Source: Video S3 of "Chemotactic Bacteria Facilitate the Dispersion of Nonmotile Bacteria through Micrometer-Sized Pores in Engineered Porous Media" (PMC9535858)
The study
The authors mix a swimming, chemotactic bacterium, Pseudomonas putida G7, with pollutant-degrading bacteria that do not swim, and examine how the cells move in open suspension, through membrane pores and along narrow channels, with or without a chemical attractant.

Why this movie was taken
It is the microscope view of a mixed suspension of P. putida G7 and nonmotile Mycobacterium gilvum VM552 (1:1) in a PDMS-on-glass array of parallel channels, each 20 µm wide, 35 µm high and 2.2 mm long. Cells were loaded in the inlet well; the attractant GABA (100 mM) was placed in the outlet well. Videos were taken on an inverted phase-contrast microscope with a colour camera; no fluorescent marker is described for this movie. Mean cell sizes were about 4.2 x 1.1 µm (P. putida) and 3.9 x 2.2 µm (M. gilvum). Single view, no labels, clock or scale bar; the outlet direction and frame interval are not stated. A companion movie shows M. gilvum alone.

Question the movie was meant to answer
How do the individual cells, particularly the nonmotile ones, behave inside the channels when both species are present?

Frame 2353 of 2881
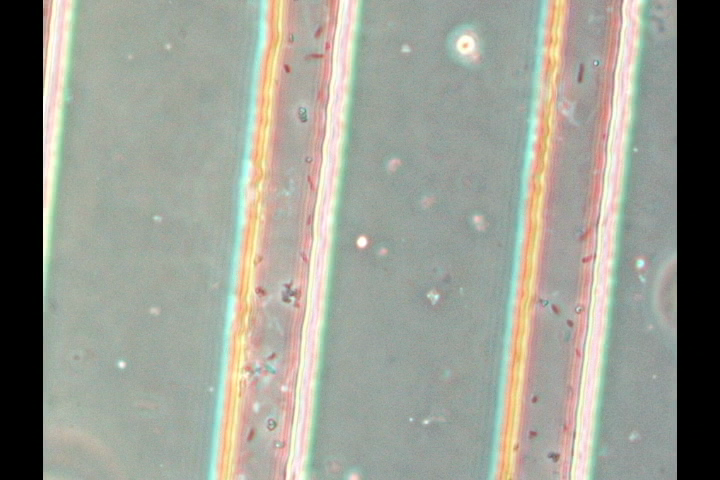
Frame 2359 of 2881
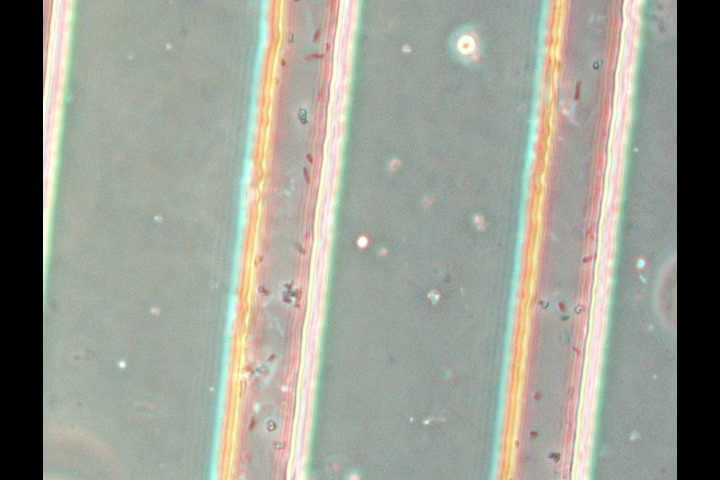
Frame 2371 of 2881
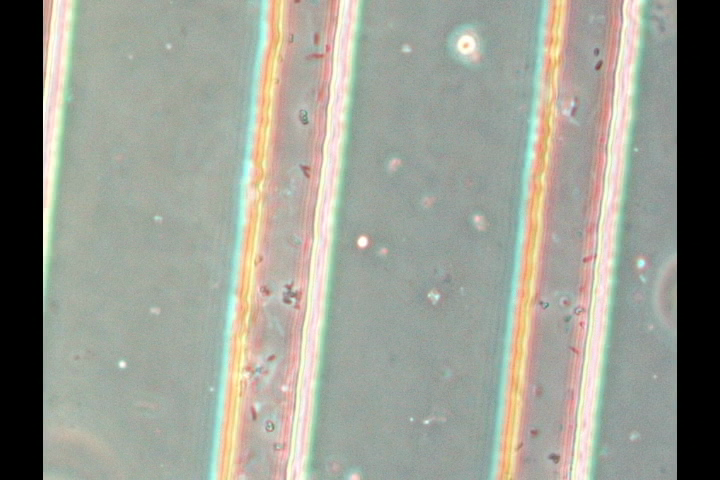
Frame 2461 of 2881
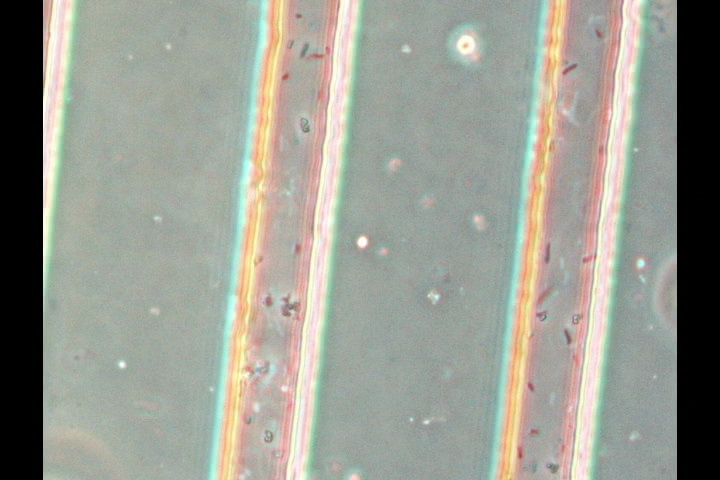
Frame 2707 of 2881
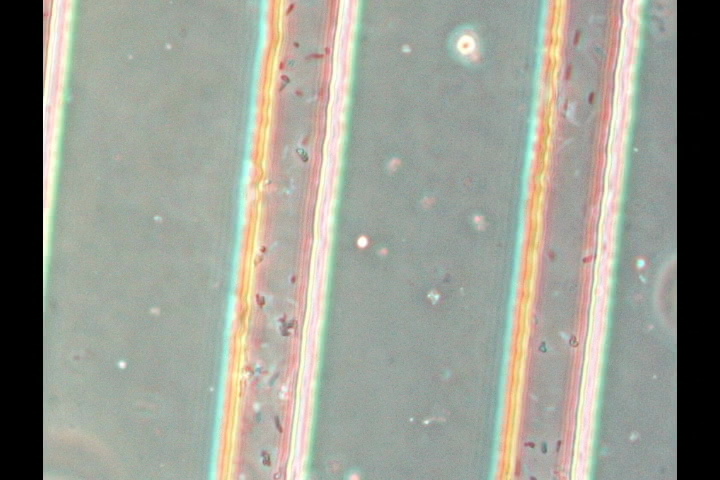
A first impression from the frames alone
A formerly drifting cell pair climbs against the flow, then keeps station for over 500 frames. The pair drifts with the other compact bodies until about frame 1690, stalls, climbs about 8 µm upstream by 2353, and climbs again at 2496-2536 and 2846-2881. Between climbs it slips back only a few µm, so its position at 2881 is within about 2 µm of that at 2353, while free bodies travel well over 15 µm downstream. Flow or Brownian motion alone should not repeatedly cancel the drift. Inference: plausible M. gilvum carrying an attached P. putida that works intermittently, an elastic tether at a new site, or local return flow. The first would be biological hitchhiking, which the background does not predict for this pair. No carrier resolves.

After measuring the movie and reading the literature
Drifting cell pair repeatedly carried back upstream
One V-shaped pair of bacteria drifting down a narrow channel was carried back upstream three times; two of the three climbs fell within the stay of another bacterium beating at the nearby wall, but the same association failed to appear in 20 of 20 other comparisons, so the cause stays open.

What failed comes first. A clean test of cause, a map of the flow or labelled flagella, cannot be made from this movie. The replication test that could be run gave no support: 0 of 20 other pairings of a low-step body with a wall-flicker episode showed a climb of 1 µm or more, though that detector also catches passing cells. At the same site an earlier occupancy produced only 1.3 µm of upstream motion, and the third of three climbs has no visible trigger.

The observation itself stands. One V-shaped pair, recognisable from the first frame to the last, drifts at about 1.3 µm/s, stands nearly still for some 550 frames and is then carried upstream three times, by 6.0, 2.8 and 3.6 µm, the last cut off by the end of the file. It slips 3.1 and 4.5 µm between climbs and ends 1.2 µm from its place at frame 2351, while the clump would drift about 15 µm. The peak speed of about 6 µm/s is not Brownian, and fixed beads do not move. It is the only one of 22 long low-step tracks to climb more than 5 µm.

The stills missed a second cell. A red rod swims down the wall, parks 5-6 µm away at about frame 2226, flickers strongly and leaves near 2541. The pair reverses toward the wall within one or two sampled frames of the arrival, circles about one and a half times, and its second climb ends as the rod leaves. In the two empty windows it does not climb. This timing suggests an eddy pumped by a stuck swimmer. Surface-bound actuators are known in theory to do this (PMC7997990), and stuck P. putida can keep beating (PMC5711944).

An ordinary account is as likely: the pair includes a P. putida and swims near the wall now and then. That covers all three climbs, and a rod elsewhere rests at the wall and then moves off upstream. I give each about 38%. Hitchhiking on a nonmotile cell, the first reader's preferred meaning, has no direct evidence, because neither species nor a carrier can be identified. Contact pushing and a tether are less likely.

The paper's text, Figs 1, 3 and 4 and the supplement passages report only downstream transport and do not show this pair climbing. The claim is limited to one pair at one site. Beads around wall-parked, flagella-labelled cells would decide.

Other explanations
1. The pair moves by itself, about 38%. Two P. putida, or one attached to an M. gilvum (the hitchhiking part about 8%). For: covers all 3 climbs, including climb 3; all occur near the wall; a rod elsewhere rests at the wall and then moves off upstream (track 28); arms look about 2.5-3 by 1 µm, not obviously broad M. gilvum. Against: no burst in the first 1650 frames; the turn at the rod's arrival would be coincidence. Species cannot be told.
2. Contact pushing, about 12%. For: seen for track 128. Against: in climbs 1 and 2 the rod stays about 4-6 µm behind without visible contact; hidden cells in depth not excluded.
3. Elastic tether, about 8%. For: climbs 1 and 2 end within 0.5 µm of each other; pale fibrous material nearby. Against: climb 1 accelerates (-0.8 then -5.1 µm/s) and the return path is displaced.
4. Channel-wide counterflow, about 3%: other bodies by that wall have positive median velocities, 0.12-0.49 µm/s.
5. Stage drift, identity swap, Brownian motion: rejected, about 1%.

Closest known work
Nearest opened: PMC7997990 (passages): theory of surface-bound actuators moving nearby particles, citing bacterial carpets. Same mechanism class if the eddy reading holds; it does not show one stuck bacterium moving a neighbouring cell. What is left as new is only a single suggestive episode.
PMC5711944 (opened, passages): P. putida stuck to glass can keep a running flagellar bundle; neighbours not examined.
PMC8397704 (opened, passages): spores carried on flagella of motile bacteria; known hitchhiking, no carrier seen here.
PMC9535858 (opened, passages): the source; downstream cotransport only.
Not opened, abstracts only: PMC4992151 (algae entrain particles), PMC6668461 and PMC13742569 (bacteria swimming upstream near surfaces, which would make rival 1 ordinary).

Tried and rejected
Stage drift; identity swap; wall-wide return flow; a general upstream search flags many real swimmers, so only low-step tracks were compared. Replication at other wall-flicker sites: 0 of 20. Track 28 as a passive climber: it is a rod. Flow mapping at the site failed for lack of passing bodies. The pair's track is disturbed by contact around 1086-1180 and by passing cells around 1716-1800, so small hops there carry little weight. The faint wall-edge change in background-subtracted frames was checked against raw frames. Searches for a stuck bacterium moving a neighbour gave no direct match; the index covers open papers only.

